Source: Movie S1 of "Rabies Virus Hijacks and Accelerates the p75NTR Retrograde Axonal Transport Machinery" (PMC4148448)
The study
The authors grow mouse embryonic (E12.5–13.5) dorsal root ganglion explants in microfluidic chambers. Cell bodies sit in a proximal channel and axons extend through microgrooves into a distal channel. They use live imaging to ask how rabies virus (RABV) enters axon tips and behaves along axons, and what the receptor p75NTR contributes.

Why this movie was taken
It is part of the basic description of virus in axons. After serum and trophic factor starvation, virus was added only to the distal channel and incubated for about 1–2 h before imaging. Green is EGFP fused to the viral phosphoprotein P, so green spots report virus particles. The axons are unlabelled; a groove typically holds 2–5. Single panel, spinning disc confocal, 60× lens, one frame every 2 s; the printed clock (min:s) runs from 00:00 to 06:38. No scale bar is visible. The caption does not say which side of the frame faces the cell bodies.

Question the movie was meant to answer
Do virus particles move within the axons, and if so, in which direction and how steadily?

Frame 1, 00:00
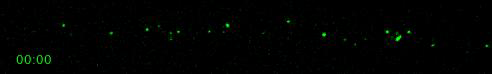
The axons are those of sensory neurons from mouse dorsal root ganglia, running through a microgroove between their tips in the distal channel and their cell bodies in the proximal one. In axons generally, microtubules point their plus ends toward the tip, so dynein hauls cargo such as signalling endosomes toward the soma while most kinesins drive it outward. Rabies virus is known to exploit this route: its surface glycoprotein binds receptors including p75NTR, the particle is endocytosed, and it is thought to travel as a passenger inside the endosome. EGFP-P sits inside the virion with the nucleocapsid, and 1–2 h is probably too early for much newly made P, so the signal should mostly report incoming particles.

At this moment virus is already spread along the groove as more than a dozen separate spots in a narrow band, as expected if axons have taken it up at their tips and carried it inward. The spots differ in brightness, and one elongated, brighter patch lies among dimmer neighbours, probably several particles sharing a carrier or lying close together. With the axons unlabelled, one frame cannot show which spots are inside, which share an axon, or which are moving. The coming frames test whether they travel, which way, and how steadily.

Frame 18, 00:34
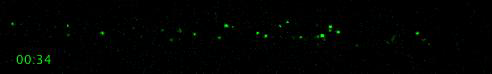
The axons are carrying virus in a strongly one-way stream. Over 34 s many EGFP-P spots advance in the same direction along the groove, some crossing roughly a tenth of the visible length in about 10 s. A directed bias this consistent is not what diffusion gives, and fits motor-driven transport along microtubules inside axons. With virus supplied only at the tips, the direction is probably retrograde, toward the cell bodies, and dynein the likely motor, though the frames do not show orientation.

The particles are not equally mobile. The brightest mid-groove spots barely shift while others pass them, so those carriers are probably paused, detached from motors or still outside the axon. One spot near the upstream end lingers and may drift slightly backward, possibly opposing kinesin pull.

The elongated patch from the first frame breaks into separate spots within seconds, so it was probably particles crossing or bunching, not one shared carrier. The upstream end then empties, suggesting uneven arrivals.

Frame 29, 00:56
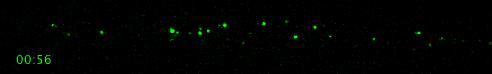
The axons keep the virus stream running in the same single direction, and individual carriers now show stop-and-go movement. Two bright mid-groove EGFP-P spots start almost level; one hardly moves for about 4 s, advances quickly, stalls, then creeps on. Its neighbour also speeds up and slows but covers over twice the distance, roughly an eighth of the visible length. Each carrier therefore seems to have its own motors and perhaps its own axon, with dynein teams probably engaging, stalling at obstacles or competing with kinesin.

This revises the last note: at least these bright spots were paused cargo, not virus stuck outside axons. Other spots, including one near the groove's middle, hold position while particles pass, so the tracks remain passable; whether these are parked inside or attached outside is unresolved.

The leading spot has left downstream, and faint spots appear at the upstream end, consistent with continuing, uneven supply from the tips. A small backward step near the downstream end is too ambiguous to call a reversal.

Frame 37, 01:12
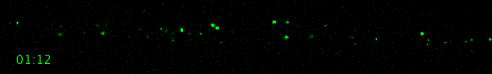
The axons keep moving virus in the same direction, but individual carriers now pause, restart and briefly back up. One bright EGFP-P spot advances, slips back for one 2-s step about as long as its forward ones, then runs on until it nearly touches a carrier that had just stopped ahead. That slip far exceeds the jitter of the stationary spots, and a bright spot near the upstream end also settles slightly backward, so short reversals now look real. Probably kinesin briefly wins against dynein, or the carrier relaxes elastically.

A mid-groove spot that sat still for about 10 s starts moving again, so it too was parked cargo. Another carrier draws level with a dim stationary spot, overlaps it and emerges beyond, leaving it in place; it either switched microtubules or runs in a neighbouring axon. The new close pair likewise forms by catching up, supporting bunching for the first frame's patch.

One bright spot speeds up as it runs downstream, then dims, perhaps leaving the focal plane.

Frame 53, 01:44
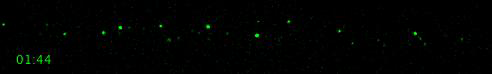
The axons now carry two populations of virus at once: carriers that run and carriers that stay parked. A faint EGFP-P spot runs toward the downstream end without an obvious stop, crossing about a quarter of the visible length in some 26 s and passing two spots that hold their places. Another runner leaves the parked spot near the upstream end behind, then gradually slows. Such long runs probably reflect dynein teams that stay engaged.

Three spots stay essentially fixed throughout, so they may be tethered, stalled or attached outside an axon. Another near the downstream end creeps slightly backward while its neighbour does not, which argues against stage drift.

A bright runner merges with a stationary mid-groove spot, then two separate again. The simplest reading is overtaking, though the parked carrier could have left as the newcomer stopped. Upstream of them, a bright carrier pauses for about 10 s, advances, then slows, so pauses remain reversible.

The stream also has a faint counter-current. A dim mid-groove carrier moves backward at a nearly even pace, covering about a twentieth of the visible length in 16 s, and a second dim one backs up about half as far. Kinesin probably pulls these, since both travel too far and too evenly for recoil.

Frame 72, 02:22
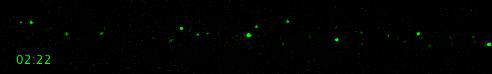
The axons keep moving virus one way, and two carriers now show how sustained a run can be. A bright EGFP-P spot newly arrived at the upstream end covers about a quarter of the visible length in 32 s, slowing and quickening without reversing. Another, closer to the downstream end, travels about as far in 38 s. Both pass parked carriers without displacing them; the second is offset sideways as it passes, suggesting a separate microtubule or axon.

A mid-groove carrier creeps backward for about 12 s, turns, runs forward several times that distance, then nearly stops. Parked spots on either side hold still, so this is the clearest reversal of a bright carrier yet, slower than the earlier 2-s slip and much shorter than the retreats of the dim carriers. Probably kinesin or slack in the attachment let it drift before dynein regained control.

The brightest mid-groove carrier makes one short advance and parks again. Another bright arrival upstream shows that supply continues, probably from virus still entering at the tips.

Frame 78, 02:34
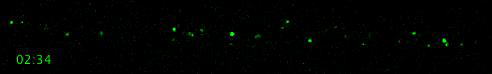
The axons receive a closely spaced series of carriers from the tip side, and each sets its own pace. A bright EGFP-P spot enters fast, slows, steps forward again and stops, covering about a tenth of the visible length in 10 s. A dimmer follower keeps almost constant speed for 8 s and catches it, while a third, just behind, advances and then stalls. They share a narrow lane yet do not move in lockstep, so the new close pair is again bunching, probably by carriers with separate motor teams.

The brightest mid-groove carrier makes most of its advance in one 2-s step, then parks. A dimmer carrier beside it waits about 4 s and appears to run past it, though it is faint enough that its identity is not certain. Near the downstream end, another carrier overtakes a dim stationary spot, which reappears behind it. Several parked spots still do not move, and no sustained reversal appears. Stop-and-go therefore seems to be set locally, carrier by carrier, probably by dynein engagement and obstacles, rather than by an axon-wide signal.

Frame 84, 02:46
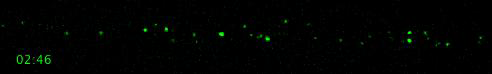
The axons show the full range of transport at once: one carrier runs almost steadily while others start and stop. A newly arrived EGFP-P spot covers roughly an eighth of the visible length in 10 s at nearly constant speed, as expected if its dynein stays engaged. A bright carrier ahead of it advances in bursts separated by a pause of about 4 s, leaving its dimmer neighbour nearly in place. That close pair was therefore probably two separate carriers.

Mid-groove, the brightest carrier creeps slightly backward for 4 s, steps forward and parks again. A second bright carrier, also parked, starts in that same 2-s step, but keeps running and passes a stationary spot, which stays put. The shared start could be chance or a local effect within one axon; several parked spots did not respond, so it gives little support to an axon-wide trigger. One bright carrier leaves downstream, and another spot appears upstream, so supply continues.

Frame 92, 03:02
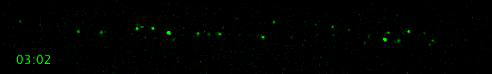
The axons release several held carriers without reversing the overall stream. The brightest mid-groove EGFP-P spot, which until now made only short advances, stays parked for about 6 s, then covers roughly a tenth of the visible length in 10 s, speeding up as it passes a stationary spot. A long pause therefore need not mean lost motors; dynein probably re-engages, or an obstacle clears. The carrier behind slows on nearing it but does not accelerate with it, so the two are not linked.

Upstream, a close pair splits: one member runs at nearly constant speed for 8 s while its partner stays. Another parked mid-groove spot begins advancing too.

Near the downstream end, a parked carrier moves backward over about 4 s, at a speed similar to some forward movements, then holds its new position while its neighbour stays fixed. This favours a brief kinesin-driven reversal over elastic recoil or drift, though it remains a short exception.

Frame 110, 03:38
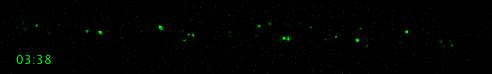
The axons sustain long runs in the same direction from several carriers, and one pair of particles now travels together after meeting on the way. A bright EGFP-P spot in the upstream half creeps for about 10 s, covers roughly an eighth of the visible length in the next 12 s, then slows. A dimmer carrier that had been following it closes in as the run begins; the two overlap, and two similarly bright spots then advance close together, their gap widening and narrowing. The pair therefore probably formed by catching up, although sharing a pace afterwards could mean separate carriers in one lane or a link made when they met.

A fresh arrival from the tip side crosses about a quarter of the length in 20 s. It runs fast, waits about 6 s beside a dim parked carrier, then runs again at almost the same speed, passing a bright parked spot that does not move. As it leaves, the dim carrier beside it moves backward over about 4 s, so opposite movements start from nearly the same place.

Near the downstream end, one carrier creeps slightly backward over some 24 s while its neighbour stays fixed, so slow retreat is local, perhaps from kinesin pull. Net transport still depends on strongly biased, probably dynein-driven runs.

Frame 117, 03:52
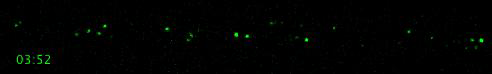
The axons keep the stream running one way, but a dim carrier near the upstream end travels backward for about 12 s. It covers roughly a twentieth of the visible length, moving fastest mid-run, while a bright parked carrier nearby stays fixed. It is probably the one that stepped backward as the last arrival left it; if so, it has retreated about a tenth of the length in some 20 s. If these are all the same faint EGFP-P spot, this is the longest reversal yet, probably kinesin-driven and too far for elastic recoil.

The bright pair advances together for another tenth of the length, its gap fluctuating. In the last 2 s the leader moves on while its follower stalls or slips back, opening the widest gap. That weakens the shared-carrier idea; a loose tether or two carriers on one track remain possible. A second pair arrives from the tip side and keeps nearly constant spacing over 4 s, so similar speeds alone do not prove linkage.

Farther downstream, one bright spot separates into a carrier that runs on, pauses and resumes, and a dimmer one that creeps slightly backward.

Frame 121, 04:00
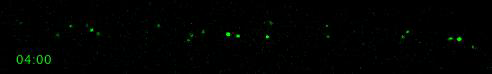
The axons release a parked pair of carriers as a unit, which revives the idea that some close pairs are linked. Near the upstream end, two EGFP-P spots sit still for about 2 s. The brighter, rear one then starts first, closing the gap, and both run nearly in step for 4 s. A loose tether or shared carrier would do this, though a common obstacle clearing is also possible. The mid-groove pair behaves differently: its leader slips back slightly, then advances while its follower stays put, and the follower closes in only in the last 2 s. Any link there must be slack.

Single carriers change gear within seconds. One covers about a twentieth of the visible length in 2 s, stops, then resumes. Farther downstream, another runs roughly a sixth in 8 s, fastest mid-run, passing a parked spot that stays in place. Near the upstream end, a newcomer stalls beside a parked carrier for about 2 s, then passes it, so parked cargo may sometimes delay traffic without blocking it.

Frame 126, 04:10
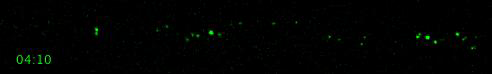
The axons carry the released upstream pair as if it were one load. Its two EGFP-P spots run together for about 4 s, slow almost to a stop, then restart in the same 2-s step and advance equally, with their spacing kept within narrow limits. Sharing several speed changes is stronger evidence for linkage than similar speed, so a shared carrier or short tether now looks likely, though a common obstacle could also set the rhythm. A new arrival closes in from behind as they restart, but one coincidence does not show that it pushed them.

Just ahead, a previously parked carrier moves steadily backward for about 6 s until it lies beside the pair's leader, so opposite movements coexist in the groove, probably driven by kinesin and dynein.

Mid-groove, another carrier catches the second pair's follower; the spots then overlap and individual identities are lost. Farther downstream, a dim carrier runs at nearly constant speed for 8 s, passing a parked spot on a slightly offset path.

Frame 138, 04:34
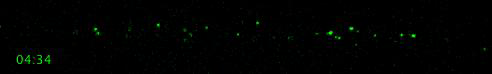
The axons carry the released upstream pair onward, and the two particles still behave like one load. The brighter EGFP-P spot stays behind a dimmer leader while both cover about a fifth of the visible length in 24 s. They run fast, almost stop together for about 4 s and restart together, with a gap that stays near a fiftieth of the visible length. The leader becomes very faint for part of the run, so its identity rests on its position and on this steady spacing. A shared carrier or short tether explains this best, though a common track is not excluded.

A third carrier comes from behind on an offset path, overtakes both members and parks; the brighter member later draws alongside it and moves on. That is an ordinary pass, not the pair coming apart. The carrier that had been moving backward stops once the pair has passed and drifts forward again.

Mid-groove, one dim carrier covers nearly a fifth of the length in 24 s at fairly even speed, overtaking another that creeps the same way. A bright runner passes a parked cluster without displacing it. Upstream, a carrier waits about 4 s and then accelerates, while a new arrival covers roughly a seventh of the length in 12 s. The parked pair near the downstream end stays put.

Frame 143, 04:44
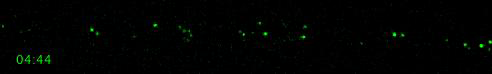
The axons let a loose convoy run through mid-groove, led by the linked-looking pair. Its brighter, rear EGFP-P spot covers about an eighth of the visible length in 10 s, speeds up mid-run and brakes sharply as it nears a parked spot. Its faint leader stays about a fiftieth of the length ahead wherever it can be seen, although it is nearly lost during the fastest step. Just behind, one carrier alternates fast and slow 2-s steps and catches another, until the two overlap. The stretch they leave is nearly empty, so almost nothing was parked there. Such bursts probably reflect changing dynein engagement or local obstacles.

Upstream, the newest bright arrival shows a different kind of pair. It waits about 6 s just behind a parked carrier, merges with it and emerges ahead, leaving the other in place. That is most simply a pass between independent carriers, unlike the pair ahead, which keeps its order.

Downstream, two separate waiting carriers start within about 2 s of each other, though neighbours stay put, so coincidence suffices. Even the parked downstream pair splits slightly as one member steps forward and stops. A bright carrier arriving from the tip side pauses almost immediately, while another nearby advances.

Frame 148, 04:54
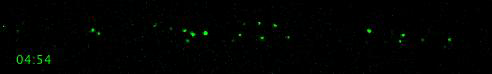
The axons bring the same-looking pair through mid-groove, its two particles still nearly in step. The bright EGFP-P spot and its leader brighten against their surroundings as they leave a parked spot, which stays behind. Over the next 6 s both slow and quicken together, their gap almost constant, and they reach the parked downstream cluster. Crowding near the parked spot blurs identities for a frame or two, but the order, spacing and brightness match the pair that came from the tip side. A loose tether or shared carrier therefore remains the better reading, with common conditions on one track the main alternative.

Upstream, the other two carriers part for good: the brighter one waits about 6 s, eases off, then leaps about a twenty-fifth of the visible length in 2 s while the other stays. These move independently. Another carrier behind starts from a near standstill and covers about an eighth in 8 s, drawing level with the one that stayed without displacing it. Abrupt starts probably reflect dynein engaging or an obstacle clearing. The downstream parked pair holds still, and only small backward slips appear elsewhere, so the net one-way bias persists.

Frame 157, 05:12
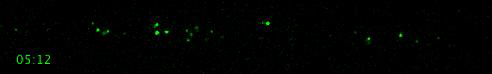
The axons carry the two mid-groove runners on almost in step. These bright EGFP-P spots wait about 2 s at the parked cluster, restart together and cover nearly a tenth of the visible length in the interval. Their gap stays nearly constant and narrows slightly only as they slow near another parked carrier; in the final crowded group their identities are less sure. They are most likely the pair that entered from the tip side: followed back, they have kept the same order and a gap near a fiftieth of the visible length over more than 70 s and nearly two-thirds of that length, sharing pauses, restarts and slowdowns. A short tether or shared carrier is now the best reading, though two carriers meeting the same obstacles on one track cannot be excluded. The dim cluster they leave stays put.

Farther upstream, a bright carrier covers about a fifth of the length, losing speed steadily until it nears a parked spot, probably as motor engagement weakens or crowding rises. Another covers about a sixth, passing a parked carrier without moving it. A third pauses about 4 s, then accelerates.

The parked downstream pair slips slightly backward late while other parked spots hold still, so this is local, and the one-way bias persists.

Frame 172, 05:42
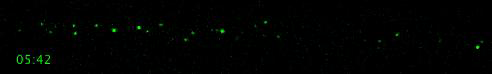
The axons give two of the clearest long runs so far, and neither depends on constant speed. One bright EGFP-P carrier covers about a quarter of the visible length in 30 s: it starts slowly, more than doubles its pace, then brakes among the spots in the crowded mid-groove group and creeps out beyond them. As it leaves, it uncovers a dim parked carrier that holds still throughout. A second carrier follows over nearly a third of the length, passing that parked spot without stopping. Sustained travel with changing speed probably reflects dynein staying engaged while load or crowding varies.

The crowded group thins out, but I cannot follow the pair through it, so whether its members stay together beyond this point is open. Nearer the downstream end, a bright spot that had been parked runs backward about a thirtieth of the length in the last 4 s, gaining speed. A dimmer forward carrier comes in beside it just before and stops where it had been, but the two differ in brightness and lie on slightly offset paths, so a swap of identities is unlikely. Kinesin probably pulls it. One carrier exits downstream and another enters from the tip side, so the one-way flow continues.

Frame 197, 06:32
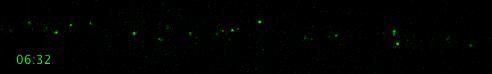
The axons keep the one-way stream going, but virus also moves backward both fast and slowly. The bright EGFP-P carrier that had just started backward covers another twenty-fifth of the visible length in 6 s, at about the speed of a forward runner that it meets head-on and passes on an offset path, then parks for the rest of the interval. Its whole retreat spans about a fourteenth of the length in 10 s, too far and fast for recoil, so kinesin probably drives it.

Others creep. A bright carrier at the upstream end edges toward the tip side for about 40 s and leaves the field there. Near the downstream end, another retreats about a thirtieth over some 30 s, then apparently turns and runs forward twice as far in 16 s. A mid-groove carrier makes a smaller retreat and also turns forward. Several parked spots hold still, so this is local, probably kinesin or a passive pull acting while dynein is disengaged.

Forward runs still go farther: two carriers entering from the tip side cover about a seventh of the length, changing order and slowing as they reach a parked spot. Near the downstream end, a dimmer carrier keeps almost constant speed for 24 s. One member of a mid-groove pair parked for over 30 s sets off while its partner stays, so long parking remains reversible.

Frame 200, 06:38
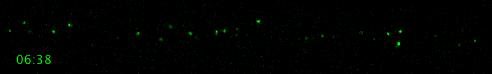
The axons end the movie as they began, with most running virus carriers heading the same way. Mid-groove, a bright EGFP-P carrier makes one quick 2-s advance, reaches a dim spot and overlaps it; which then moves on is unclear. Upstream of them, a dim carrier covers about a thirty-fifth of the visible length in 6 s at nearly constant speed. Near the downstream end, another speeds up and merges with a parked spot.

Near the upstream end, an elongated patch splits: one part creeps forward while the other steps backward, beside a bright spot that barely moves. It was therefore probably two carriers with independent motor engagement. A parked carrier in the downstream half also slips back in the last 2 s, too briefly to call a run.

Overall, virus travels with a strong one-way bias but stop-and-go, fitting dynein-driven retrograde transport, although neither motor nor orientation is shown here.

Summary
Sensory axons take up rabies virus near their tips and carry it along the groove, probably inside endosomes [PMC6070286] that dynein pulls along microtubules toward the cell bodies. At 00:00 more than a dozen separate EGFP-P spots already lie along the axons. By 00:34 many are advancing the same way, and this bias lasts to 06:38. New carriers keep arriving upstream (02:22, 02:34, 04:44) as others leave downstream, so supply continues but unevenly.

Each carrier sets its own pace. Some run far, covering about a quarter of the visible length in 32 s by 02:22 and nearly a third in 30 s by 05:42. Others park and restart; the brightest mid-groove carrier makes only short advances until its longer run at 03:02. Parked spots rarely block runners. Backward movements are far fewer, but some are real runs: one dim carrier retreats about a tenth of the length in 20 s (by 03:52), and a bright one about a fourteenth in 10 s (from just before 05:42). One slow retreat lasts about 40 s (by 06:32). The axons therefore deliver virus through biased, stop-and-go transport, without an obvious axon-wide switch.

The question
Yes, virus particles move, and the movie shows this clearly. Most running spots share one direction from 00:34 to the end, with sustained examples by 02:22 and 05:42. They do not move steadily: carriers pause, restart and change speed (00:56, 03:02), and some reverse (01:12, 01:44, 03:52, 05:42).

The movie only partly answers which direction this is. Virus was added at the tips, so retrograde travel is the likely reading, but the frames do not show which end faces the cell bodies. In a companion movie captioned as transport toward the cell body, cargo crosses the frame the same way, which adds support if the layout is the same. Movement inside axons is also inferred, because axons are unlabelled; narrow lanes and long directed runs support it. The motor is not identified.

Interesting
Parked virus restarts while close neighbours stay still (03:02, 06:32). Pausing may be set locally, by dynein engagement, obstacles or what the carrier holds; a companion movie is captioned as one virus particle that waits until p75NTR arrives and pauses after it leaves. I am confident of the restarts, less so of the cause. Imaging virus with labelled p75NTR, microtubules and dynein would show what precedes each restart.

Carriers also move backward, both fast (01:12, 03:02, 05:42) and in slow creeps (01:44, 02:22, 06:32). The bright carrier's run after 05:42 is as fast as the forward runner it crosses, so kinesin is likely; slow creeps could be passive. In vitro, dynein and kinesin on one vesicle suffice for runs, pauses and reversals [PMC10662051]. The 03:52 example depends on following a faint spot. Acute kinesin or dynein inhibition, with faster imaging, would test this.

One pair travels nearly in step from about 03:52 to 05:06, over nearly two-thirds of the visible length, keeping its order, its spacing and its shared pauses. This could mean a shared endosome or a tether; I am fairly confident of the joint travel, although the leader is faint around 04:20 and 04:40. Other pairs form by catching up (03:38) or part after a pass (04:44–04:54), so closeness alone proves nothing. Mixing two differently labelled viruses with an endosome marker would show whether particles share one carrier.

